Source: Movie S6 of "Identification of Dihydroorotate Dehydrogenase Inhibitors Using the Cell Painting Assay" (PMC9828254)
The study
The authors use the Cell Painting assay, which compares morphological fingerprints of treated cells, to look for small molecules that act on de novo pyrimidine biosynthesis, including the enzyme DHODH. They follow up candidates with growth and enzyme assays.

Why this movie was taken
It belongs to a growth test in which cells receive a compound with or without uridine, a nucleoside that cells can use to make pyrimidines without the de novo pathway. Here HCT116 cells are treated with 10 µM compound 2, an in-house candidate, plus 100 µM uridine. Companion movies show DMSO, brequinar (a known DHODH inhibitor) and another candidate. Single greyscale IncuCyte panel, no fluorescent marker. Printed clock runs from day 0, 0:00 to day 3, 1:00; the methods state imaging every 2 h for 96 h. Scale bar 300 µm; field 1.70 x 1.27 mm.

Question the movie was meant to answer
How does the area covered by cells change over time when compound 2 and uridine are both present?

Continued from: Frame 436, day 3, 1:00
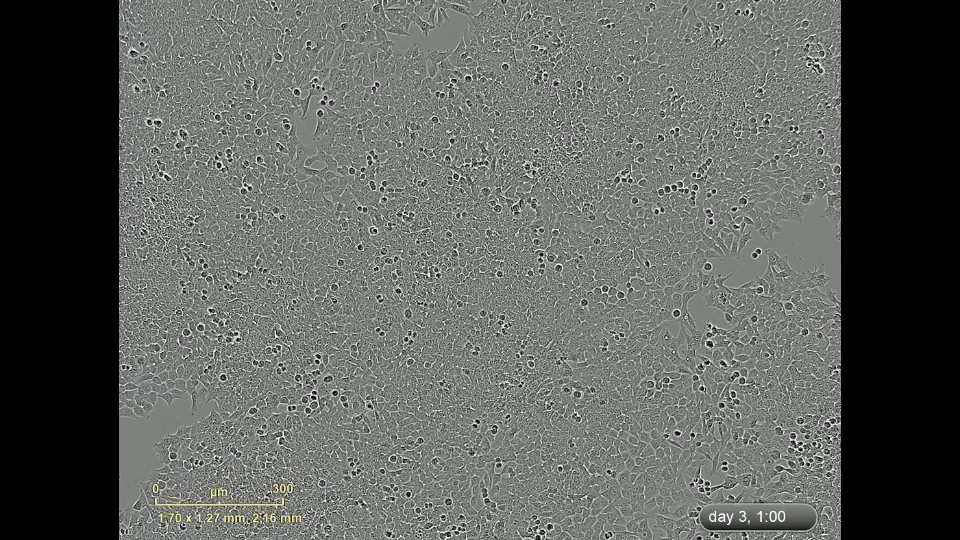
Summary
HCT116 cells need pyrimidines for every division, and make them through DHODH or salvage them from uridine via uridine-cytidine kinase. At day 0, 0:00 they are sparse, many still round. Over the first 11 hours they mainly adhere and spread, though a pair already becomes a foursome by about 8:00. From then on, flat cells repeatedly round up, appear as doublets and flatten again within about two to four hours, which fits mitosis and re-adhering daughters, although no furrow is resolved. By day 1, 7:00 single cells and clumps have become many separate islands, and by day 1, 17:00 islands are merging while round cells appear inside them. Neighbouring groups trade phases, so growth is unsynchronised. By day 2, 4:00 large sheets cover about two-thirds of the surface, their margins protruding and probably sealing through cadherin junctions. The sheets become nearly continuous by day 2, 14:00. At day 3, 1:00 the epithelium is nearly confluent with a few gaps, and round cells persist. No widespread death appears.

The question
Cell-covered area rises throughout with compound 2 plus uridine: about 10% (day 0, 0:00), 21% (day 0, 21:00), 29% (day 1, 7:00), 44% (day 1, 17:00), 67% (day 2, 4:00), 86% (day 2, 14:00) and 97% (day 3, 1:00), each within two or three percentage points. It doubles about every 17 to 20 hours over the first two days and slows from about day 2, 14:00, as free surface runs out. So the movie answers the stated question, although rounding changes footprint without changing cell number.

The movie alone does not show rescue. Of five companion movies measured the same way, two reach about 99% and three level off at about 45 to 62%, with coverage separating from this movie only on the second day. The three stalled cultures would fit inhibitor-alone wells and this one a rescued well. But file order does not securely give each movie's treatment: read in order, it would make the DMSO culture one of those that stall. The treatment labels, including this movie's, need confirming before rescue is claimed.

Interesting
1. Cells within an island often round up together while neighbouring islands stay flat. One mid-field group does so near day 0, 18:00 to 19:00, day 1, 9:00, day 1, 22:00 and day 2, 12:00 to 13:00, about every 13 to 15 hours; another small family repeats after 14 to 17 hours. Related cells probably keep similar cycle timing: tracked HCT116 sisters, and more weakly cousins, had correlated division times (PMC6299096). Moderately sure; FUCCI reporters and lineage tracking, with and without compound, would test it.

2. A few needle-thin cells stay outside the islands on the right (day 1, 7:00 and 17:00). They could be a less cohesive, more mesenchymal variant, or stressed cells. Similar elongated cells occur in companion movies that stall, so they are probably not specific to this treatment. Low confidence; E-cadherin and vimentin staining would help.

3. Many round cells remain at near-confluence, and a group in the lower-right sheet appears within the last hour (day 3, 1:00). They could be continuing mitoses, or cells squeezed out or dying under crowding. In the three stalled companions round cells become several-fold fewer as growth stops, which favours mitoses and fresh daughters as the main source. Phospho-histone H3 and cleaved caspase-3 staining, plus a live death dye, would settle it.

